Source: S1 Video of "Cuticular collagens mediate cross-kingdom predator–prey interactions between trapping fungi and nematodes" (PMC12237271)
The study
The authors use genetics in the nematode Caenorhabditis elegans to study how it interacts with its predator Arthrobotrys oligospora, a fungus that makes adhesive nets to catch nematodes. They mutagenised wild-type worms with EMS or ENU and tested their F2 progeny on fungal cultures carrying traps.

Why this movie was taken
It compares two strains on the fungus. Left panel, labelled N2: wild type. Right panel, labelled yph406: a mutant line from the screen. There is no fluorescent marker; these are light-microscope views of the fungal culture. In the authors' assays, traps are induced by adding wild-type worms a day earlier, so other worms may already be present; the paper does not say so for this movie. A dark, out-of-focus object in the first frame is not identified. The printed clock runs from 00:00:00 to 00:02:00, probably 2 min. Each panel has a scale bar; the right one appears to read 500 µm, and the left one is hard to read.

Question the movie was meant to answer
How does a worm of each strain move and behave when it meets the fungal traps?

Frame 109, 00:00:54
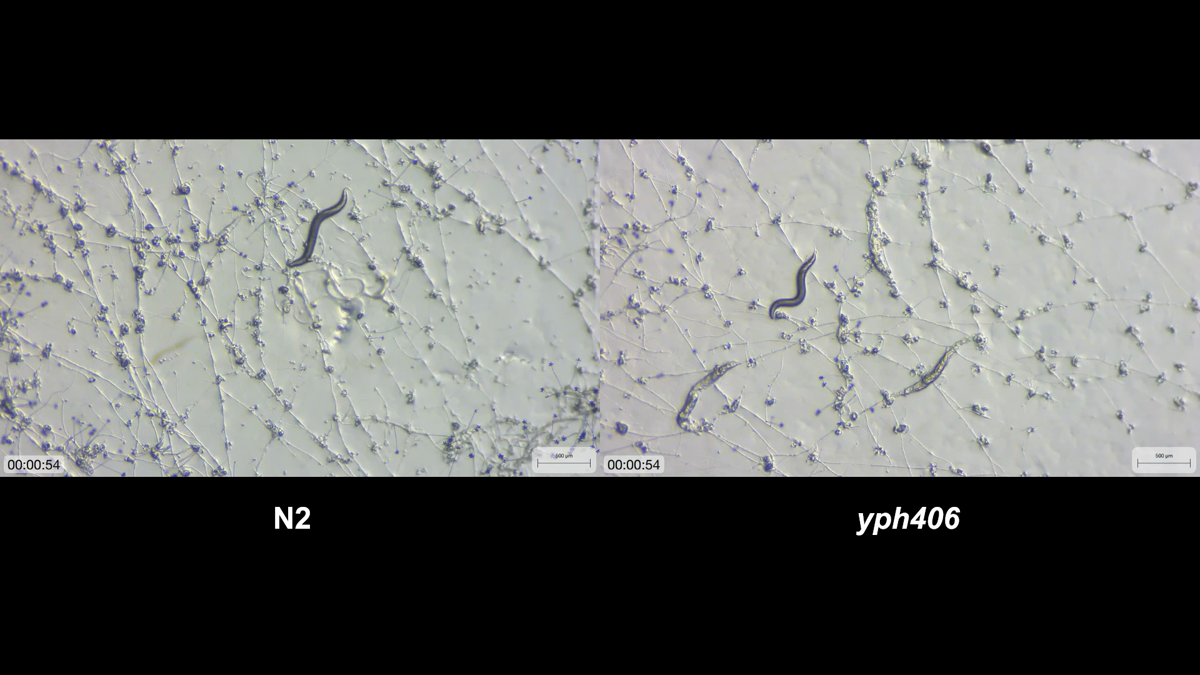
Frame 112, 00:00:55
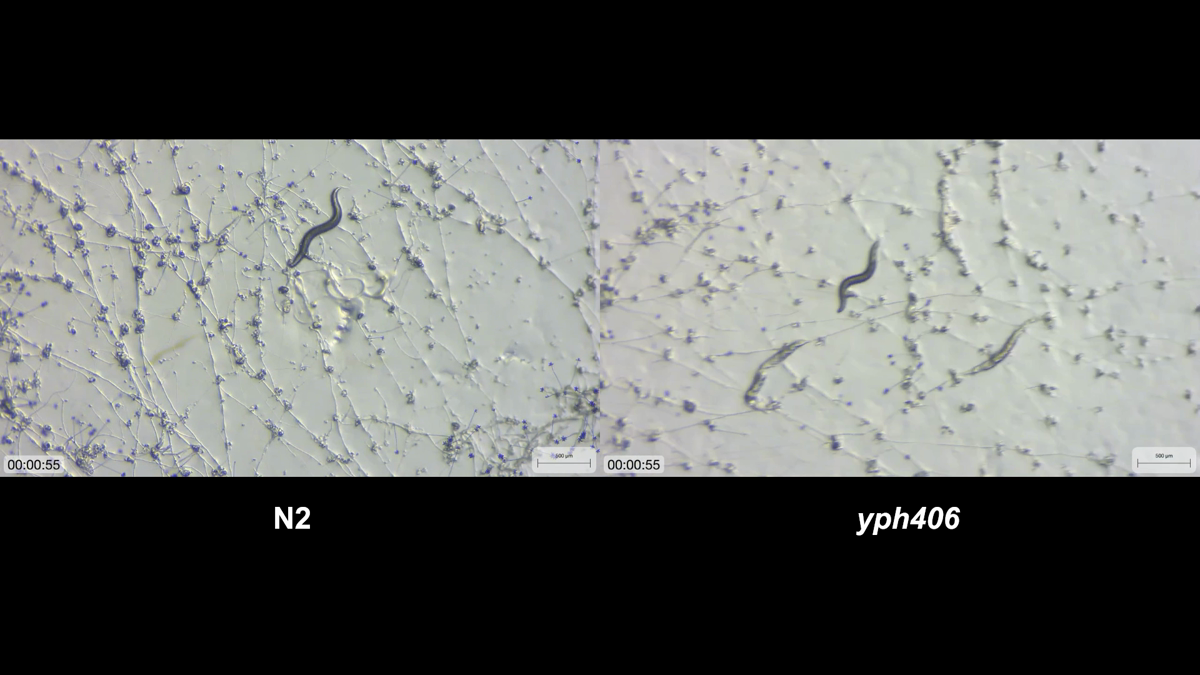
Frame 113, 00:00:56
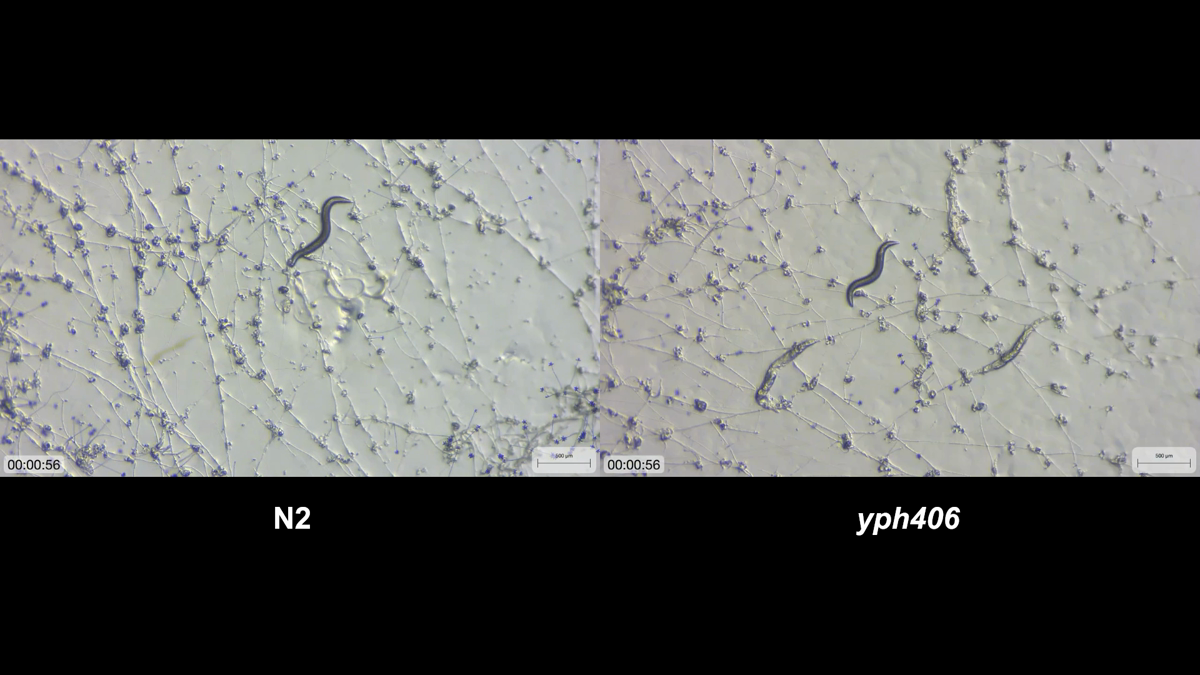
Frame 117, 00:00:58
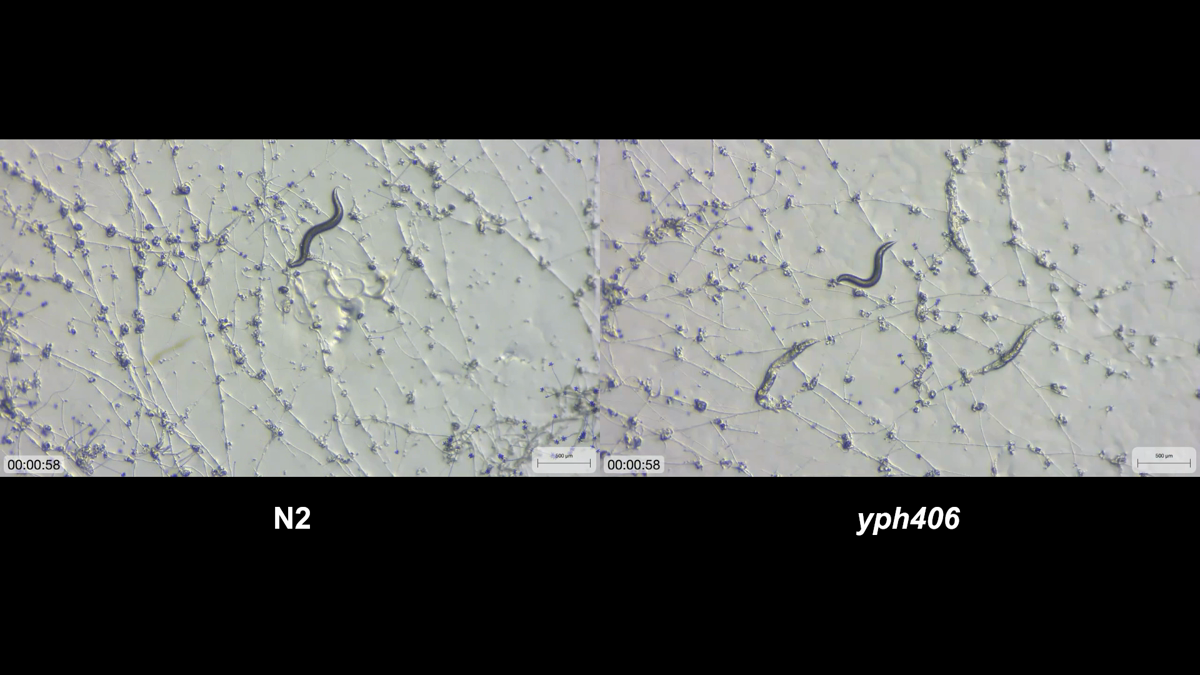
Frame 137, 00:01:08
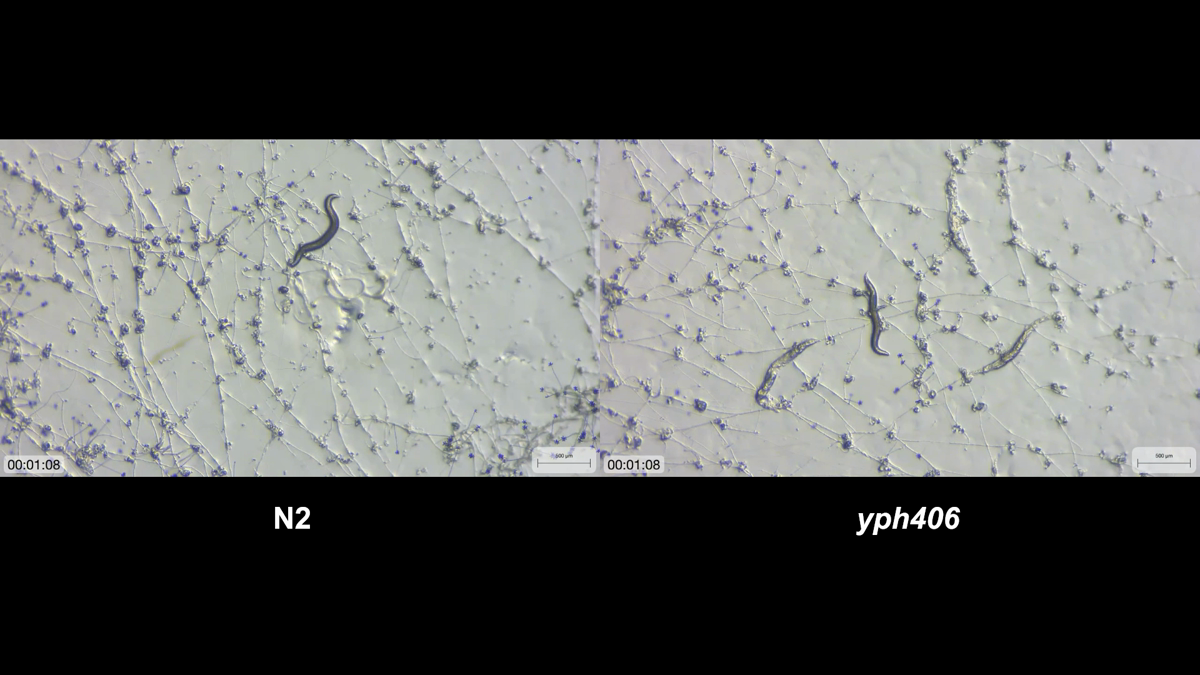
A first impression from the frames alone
The wild-type worm is anchored by its snout at one net while the mutant repeatedly slides through nets. Seen: from about 48 s the wild-type snout stays within about 0.1 mm of one net for about 72 s while the body keeps bending. Over the same period the mutant lies in a different place in each sampled frame and crosses nets in both directions. Inference: the bond to the mutant cuticle is weaker or fails faster, because the mutant goes through nets and does not simply avoid them. Limits: one worm per strain, different net layouts, and adhesive contact is not resolved.

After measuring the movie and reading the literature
Fungal net holds normal worm; mutant slips free
In this two-minute film of one worm per strain, the normal worm is held by its head at one sticky fungal net for over a minute, while the mutant slides over nets and is slowed there for about ten seconds at most, which is the contrast the paper itself reports.

A net-forming fungus catches worms by sticking to their cuticle. The first reader saw the wild-type worm anchored by its snout at one net while the mutant slid through others, and inferred a weaker or faster-failing bond. The sight is real. The bond itself is untested in this film, and I found no force measurement in what I read of the paper.

The film holds about 121 unique images, one per second, with one worm per strain. Scale is about 9.4 µm per pixel. The wild-type view is still to 0.8 px; the mutant view follows the worm, so I registered it onto one map of nets.

From frame 97 to 241 the wild-type head tip stays within 93 µm of its median position while the tail tip travels 7.2 mm. The held end is blunt and the free end tapers. Its head is pinned in 63 of 63 eleven-image windows. The mutant has a pinned body point in 4 of 63 such windows, never at an end, and in 0 of 58 sixteen-image windows. It shuttles lengthwise over the same traps before moving to another, so it does not simply avoid them.

Several measurements temper this. Over six images the mutant is pinned somewhere in 16 of 68 windows, mostly with its rear bent at a trap and again at the end of the film. It may be held briefly, and its escape is not filmed. The free wild-type tail passes the same test in 3 of 63 windows. The wild-type neck also drew away from a first net before capture.

The best explanation is weaker or shorter adhesion of the mutant cuticle. The causal support is the paper's: escape of 0% against about 40%, rescue from skin tissues but not nerve, gut or muscle, and restored collagens lowering escape. With one worm each on different nets, chance cannot be ruled out in this clip, and most mutants are still caught in the ten-minute assay.

The source text cites this very video for this contrast. Struggling of trapped wild-type worms and escape from adhesion-defective fungi are also published. What remains is a per-worm timing from one pair of worms, and a weak lead that the wild-type rear body brushed a second net several times without being held, which sits awkwardly with 'immediately captured upon contact'. Overlap in a flat image is not contact. The finding is ordinary: it is why the movie was published.

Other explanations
1) Chance or net layout in this clip (about 12%). For: n=1, different nets, and about 60% of mutants are caught in the 10-min assay. Against: mutant masks overlap the same traps for most of frames 125-173.
2) Stronger pull or different locomotion in the mutant (about 3%). For: force not measured. Against: muscle and pan-neuronal expression do not rescue.
3) Avoidance of nets (about 1%). Against: it repeatedly overlies them.
4) N2 head merely foraging there (about 2%). Against: 72 s of head fixation while the tail tip travels 7.2 mm.
5) Artefact (below 1%). Against: drift at most 0.8 px in the N2 panel; paired frames were thinned to one per second before measuring.

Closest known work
PMC12237271 (source; opened, passages and figures): nearest. Same movie, same contrast, and the same explanation (reduced cuticle adhesion). What is left as new is only a per-worm time measurement on n=1 per strain.
PMC12205622 (opened, passages): wild-type worms trapped by A. oligospora struggle and cannot escape, then go quiescent after 15-20 min. Same as the N2 panel; no nhr-66 comparison in the passages read.
PMC10662756 (opened, passages): worms escape tep1 and sso2 fungal mutants, and wild-type traps capture immediately. Same outcome from the fungal side.

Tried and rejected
Stage drift (negligible in N2; mutant panel registered). Held end = tail (rejected: free end tapers). Mutant held at mid-body rather than at an end: this test was missing at first and was run in checks. Checks mislabelled head and tail in the mutant by a wrong flip near frame 177; only the N2 part of a check and the corrected mutant run in a check (no better-fitting reversal in any consecutive pair) are used. The claim 'never held' was rejected and narrowed to 'no hold of 15 s'. A second trap movie: none. Detachment force and verified contact: cannot be run on this film. Four literature searches, of which one sought body-site data: none found in the openings returned.

